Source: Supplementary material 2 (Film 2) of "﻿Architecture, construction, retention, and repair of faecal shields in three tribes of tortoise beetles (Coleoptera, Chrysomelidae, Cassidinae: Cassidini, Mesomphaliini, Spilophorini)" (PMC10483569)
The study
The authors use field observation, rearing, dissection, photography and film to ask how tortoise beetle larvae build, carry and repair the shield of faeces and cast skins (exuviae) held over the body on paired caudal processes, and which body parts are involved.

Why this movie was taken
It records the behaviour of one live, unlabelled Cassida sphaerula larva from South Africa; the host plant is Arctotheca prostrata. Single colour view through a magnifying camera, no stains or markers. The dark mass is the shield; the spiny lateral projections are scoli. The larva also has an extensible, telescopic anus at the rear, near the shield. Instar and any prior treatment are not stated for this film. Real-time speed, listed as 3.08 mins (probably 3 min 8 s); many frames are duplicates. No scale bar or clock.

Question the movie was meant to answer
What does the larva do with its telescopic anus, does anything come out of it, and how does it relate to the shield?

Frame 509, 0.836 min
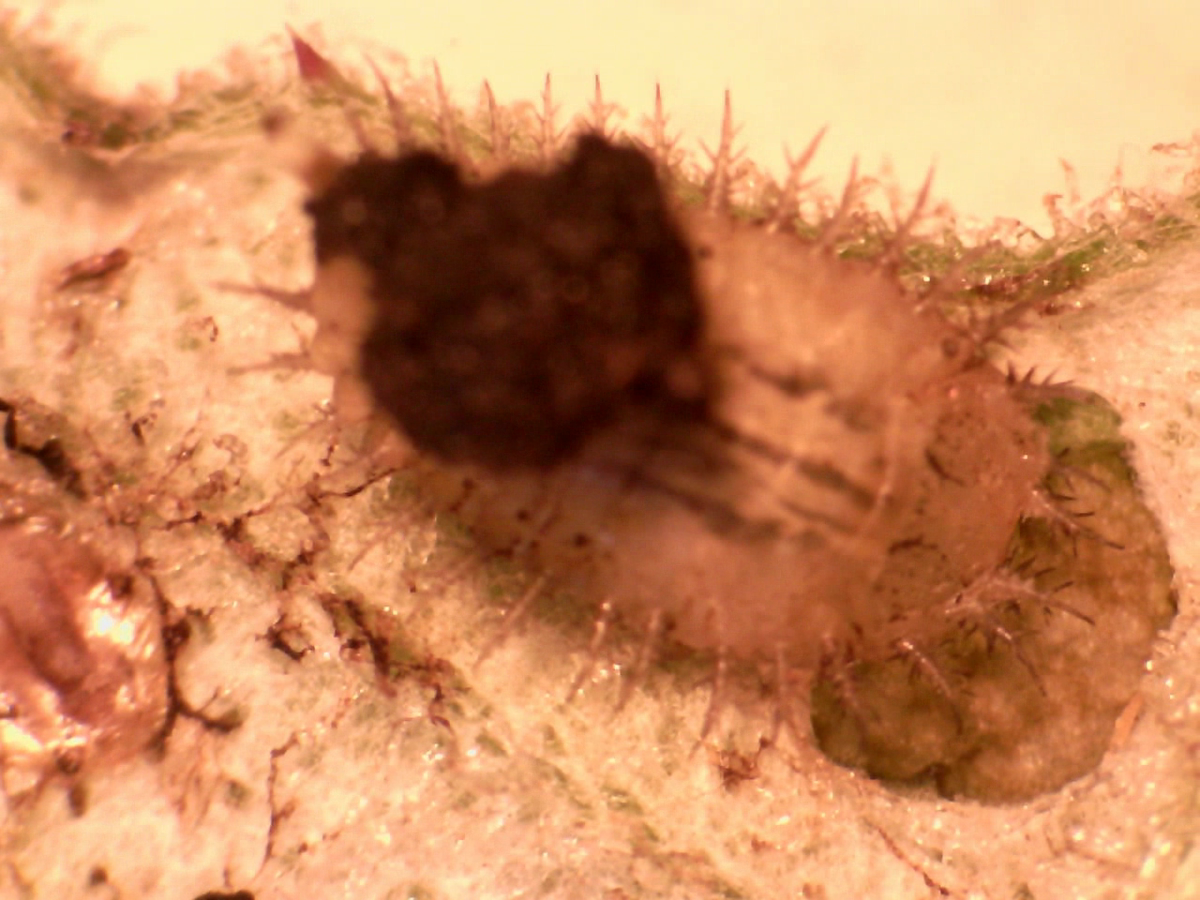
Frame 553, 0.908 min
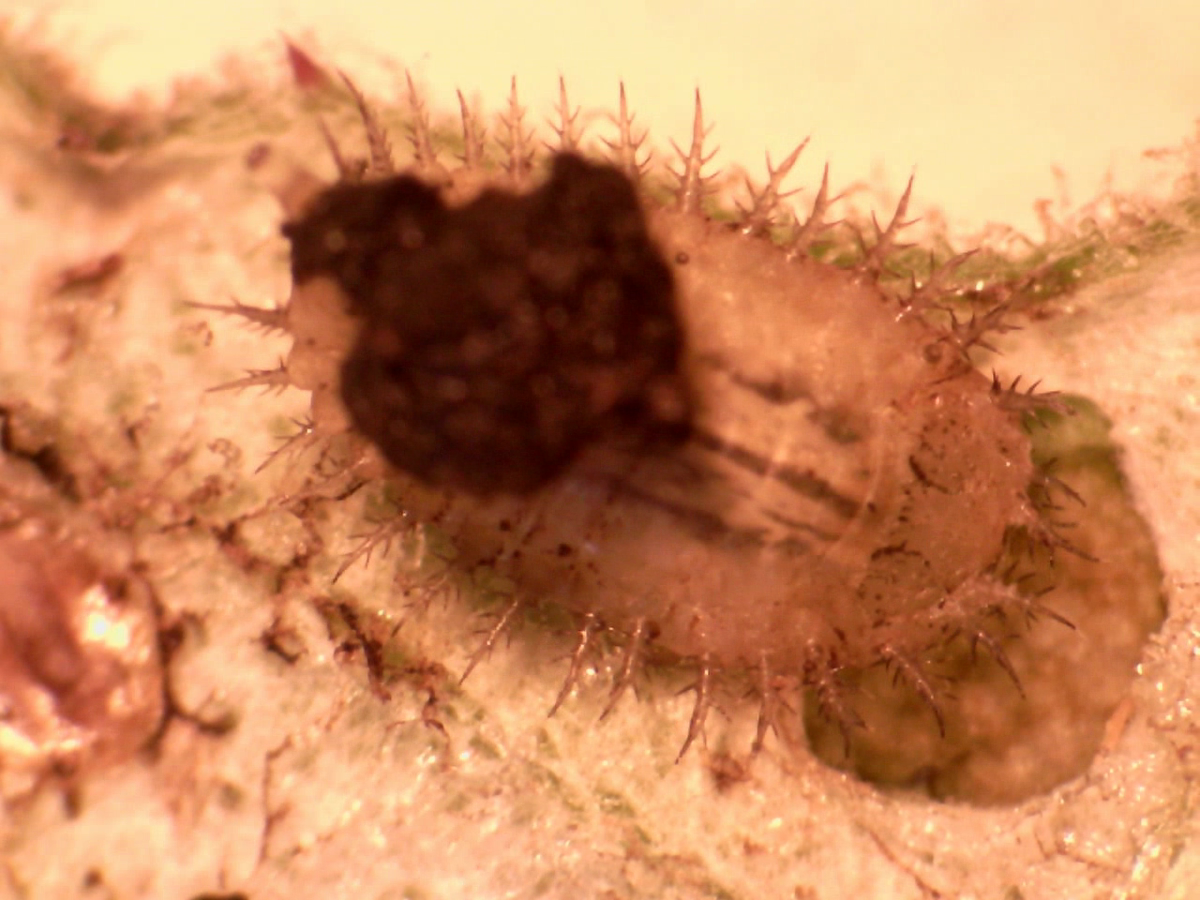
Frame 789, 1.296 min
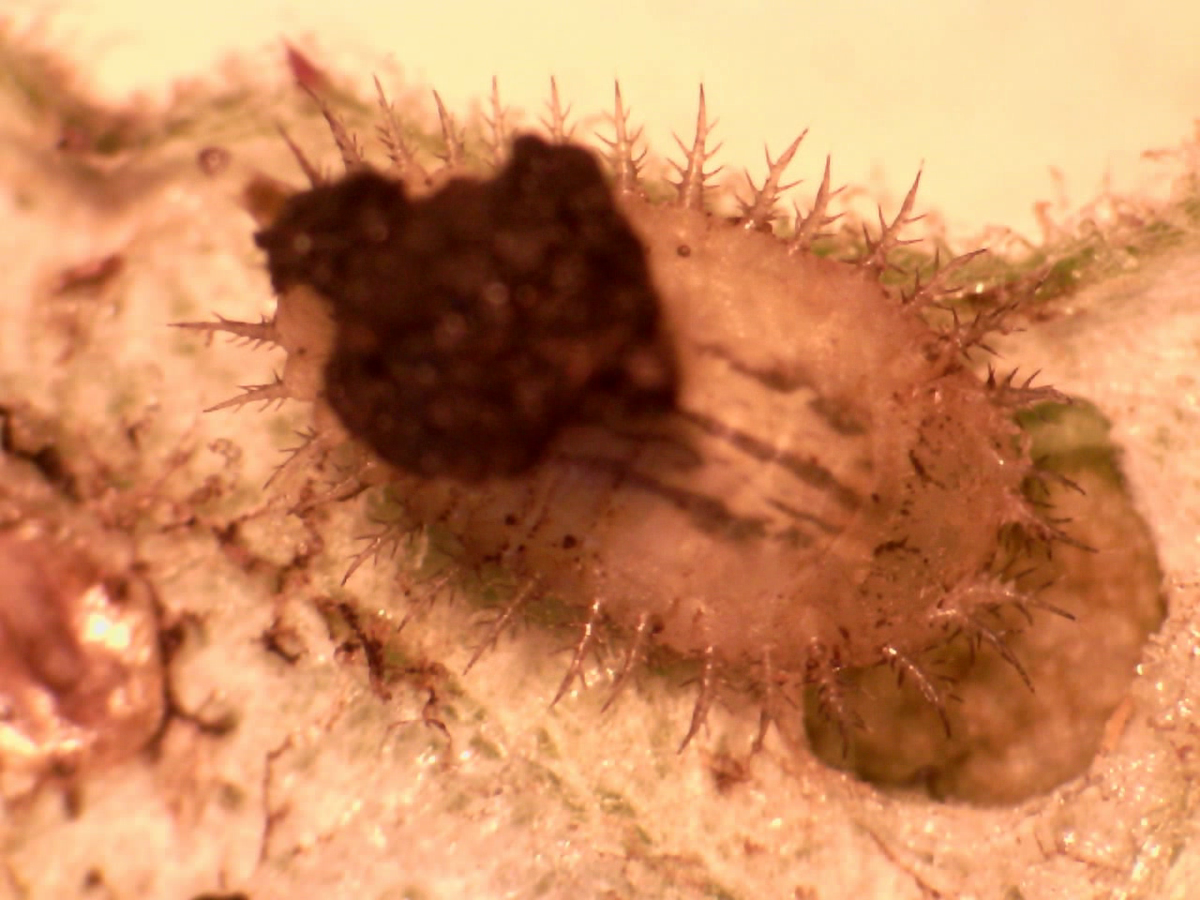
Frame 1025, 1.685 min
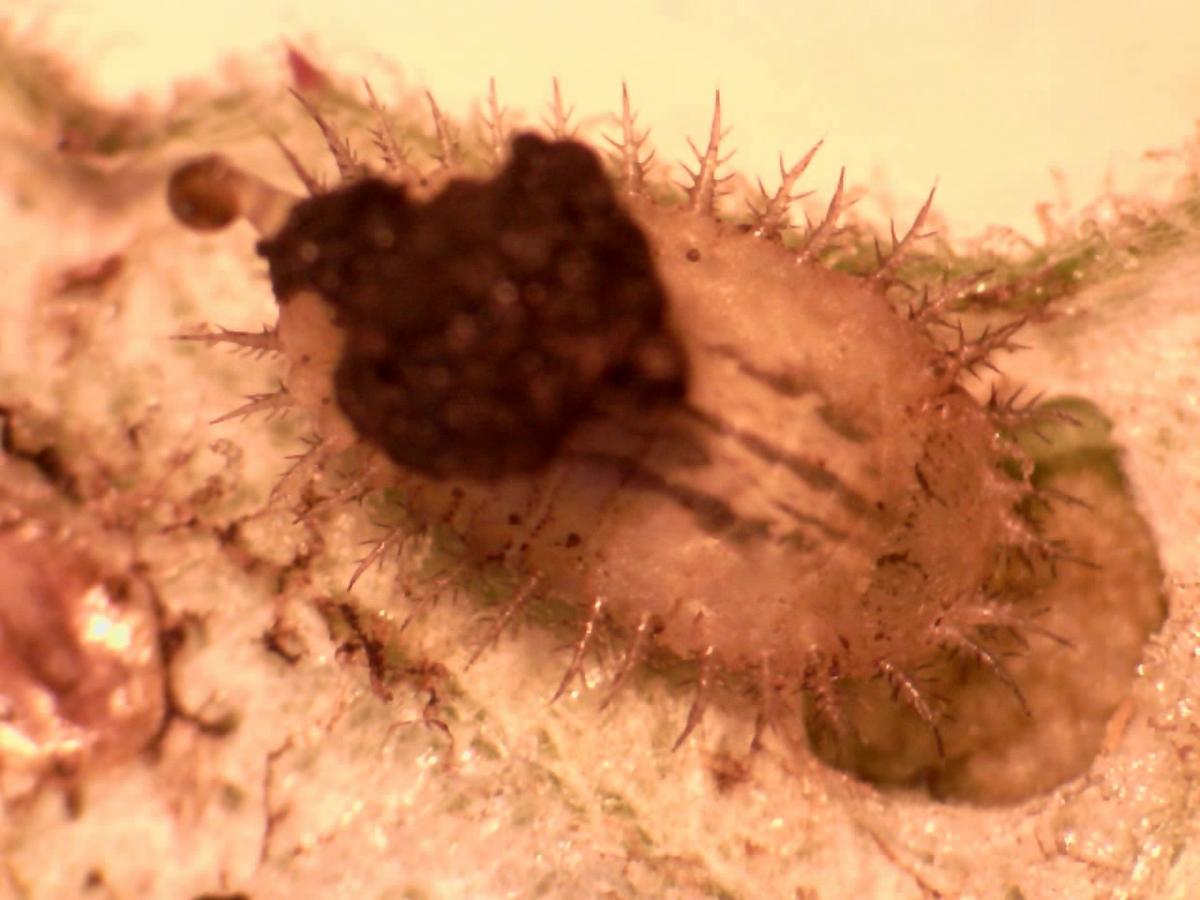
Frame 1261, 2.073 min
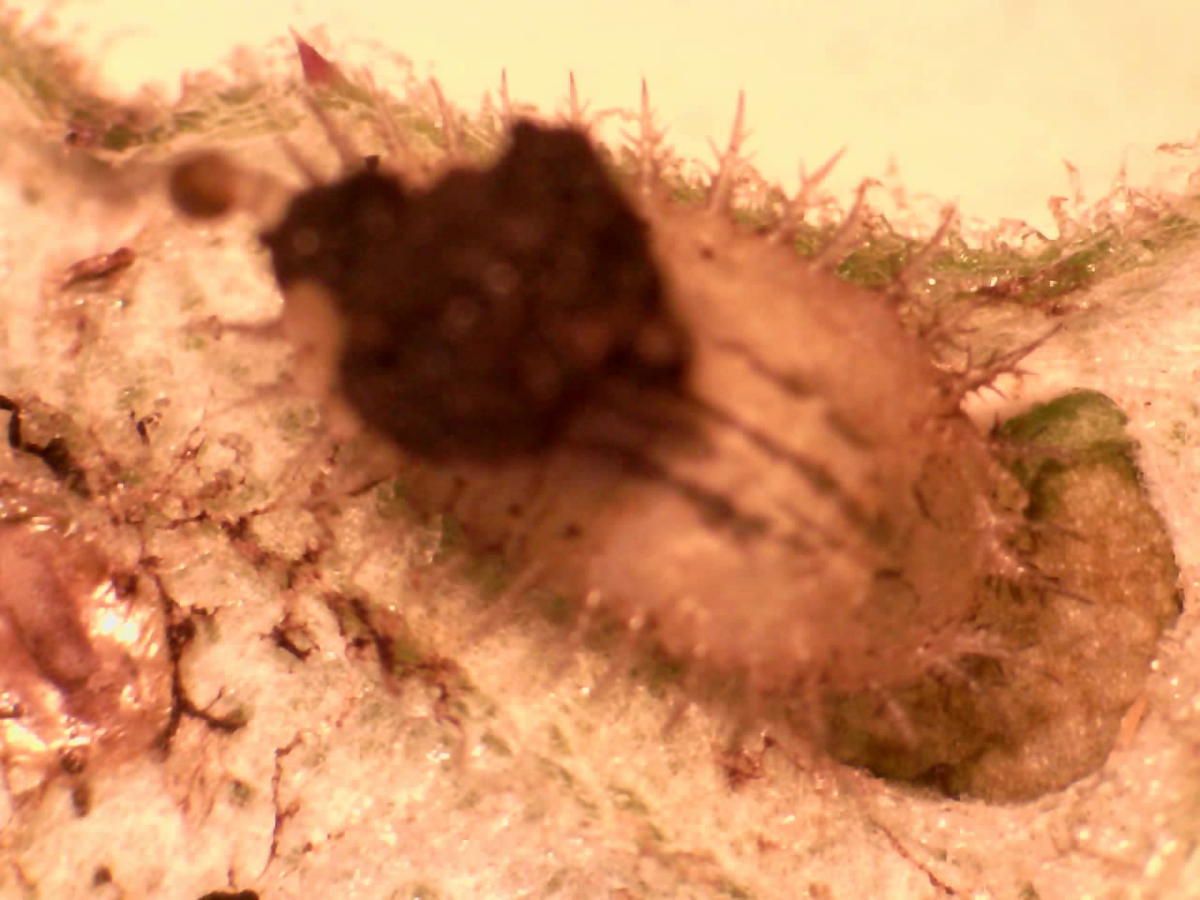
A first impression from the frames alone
The larva expels brown fluid in separate slugs: two about two seconds apart, then a third after a long pause. Frames show the pale tube filling brown from its base, a drop leaving the tip near 1.36 min, a second slug joining it by about 1.38 min, and a third arriving near 1.63-1.66 min. The tube pales behind the slugs, so material arrives as discrete boluses, not a steady stream. Insect hindguts generally move contents by muscular waves; that such waves set this spacing is inference. The background does not describe pulsed output.

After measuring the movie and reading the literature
Beetle larva's anal drop filled in three gulps
One tortoise beetle larva filled one hanging drop at the tip of its extended anus with three separate slugs of brown fluid, two about 2 seconds apart and a third about 17 seconds later; gut contractions are the likely cause but were not seen.

Two tests first. Repetition could not be tested: there is one drop from one larva, and the only other film shows no extended anus in 45 frames spread through it. And the test for squeezing found none: the outer width of the tube near its base does not change as slugs pass. That test had no known constriction to check it against and would miss narrowing inside the tube.

What is seen is clear. The larva holds its anal tube out, pale beyond the base, for 77 s. Brown fluid then enters at the base, advances as one column and swells into a tip drop at 81.0 s. A second portion is in the tube within a second; for two sampled frames it sits mid-tube with a pale stretch behind it, and it has joined the drop by 82.9 s. After about 15 s of pale tube, a third darkens the base, forms a second lobe on the drop at 99.5 s and merges. All 3 of 3 portions came from the base. The drop grows in steps of about 1,490, 2,700 and 3,940 pixels, the first resting on only three frames. A second tracker repeats the last step and finds no fourth slug of that size. Focus is stable throughout, and real refocusing later produces nothing similar.

So the observation is confirmed, with limits. The drop never detaches; it still hangs there about 86 s later. The first portion is a 3 s column, and the base does not pale fully before the second. A sharp gap behind the slug is seen for one of three.

Contraction of the gut or inner tube is the likely cause, at about 70%. Fly larvae expel faeces by hindgut then sphincter contraction every 38 s, and the source paper calls this anus peristaltic. Passive release under body pressure remains open, at about 20%. Intervals of 2.0 and 16.6 s define no rhythm.

The source paper already reports periodic droplets, and its figures of the anus, life stages, rebuilding and pupal shields show no slugs. One mismatch: it cites this film for mostly clear droplets absorbed into the shield, but here the drop is brown and is not applied before the clip ends. What is left as new is the portioning and timing within one drop. Searches found no other report, but the 1999 study the authors cite was not available. This is a real, small detail: a new case of a known kind.

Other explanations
1. Passive release: a sphincter or valve opens while body pressure drives the fluid, with no travelling wave. Fits the unchanged outer wall; fits less well the pale gap behind slug 2, which needs the lumen to empty behind the fluid. About 20%.

2. Focus or camera movement. Shield sharpness stays in its usual range (about 2.3-3.0) through 765-1037 while tube darkness halves and recovers. A registration jump near 913 falls in a quiet interval. The large refocus at about 1160-1300 gives no slug-like darkening. Under 3%.

3. Steady flow. Tube pale at mid-length and drop area flat between steps 2 and 3. Rejected for the 15 s pause; slug 1 itself is a continuous column for about 3 s. Under 3%.

4. Folding of the tube. Bands stay in place while the brown moves, and folding cannot enlarge the drop. Under 3%.

5. Fluid sucked back from the drop and re-expelled. The drop grows at each step, and slug 3 darkens the base first. Small backflow between slugs 1 and 2 is not excluded (area 1,491 then 1,313 px, within the scatter of few frames). Under 5%.

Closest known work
PMC10483569 (source, passages opened), the nearest. Same: the animal, the drop, the muscular anus, 'periodically' exuded droplets. Left as new: three portions within one drop, and their timing.

PMC4244571 (Drosophila larval defecation, passages opened). Same: discrete expulsions by hindgut then sphincter contraction. Differs: a regular 38 s cycle in a fly, no extensible anus, no held drop.

PMC12475907 (Podontia faecal armour, passages opened). Same: leaf beetle faecal coat, peristalsis of the body moves faeces. Differs: simple pore anus and pellets; no pulsed fluid in the passages read.

PMC9975225 (sharpshooter droplets, not opened, listing only). Differs: drop is flung by a sap feeder.

Gomez et al. 1999 is cited by the source but was not available to read; it may describe this.

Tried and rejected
Wall squeezing: no change in outer width, without a positive control. Shield-registered kymograph: unreliable after about 1320 and offset near 913; used only for 765-905 and, with care, 985-1021. First drop tracker: locked onto another object in some frames after 1345, values ignored; template tracker used instead, whose area at 997-1009 wrongly includes the brown tube. Drop area falls about 15% from 1060 to 1873, but focus and position also changed, so evaporation or reabsorption is not claimed. No rhythm fitted to three events.

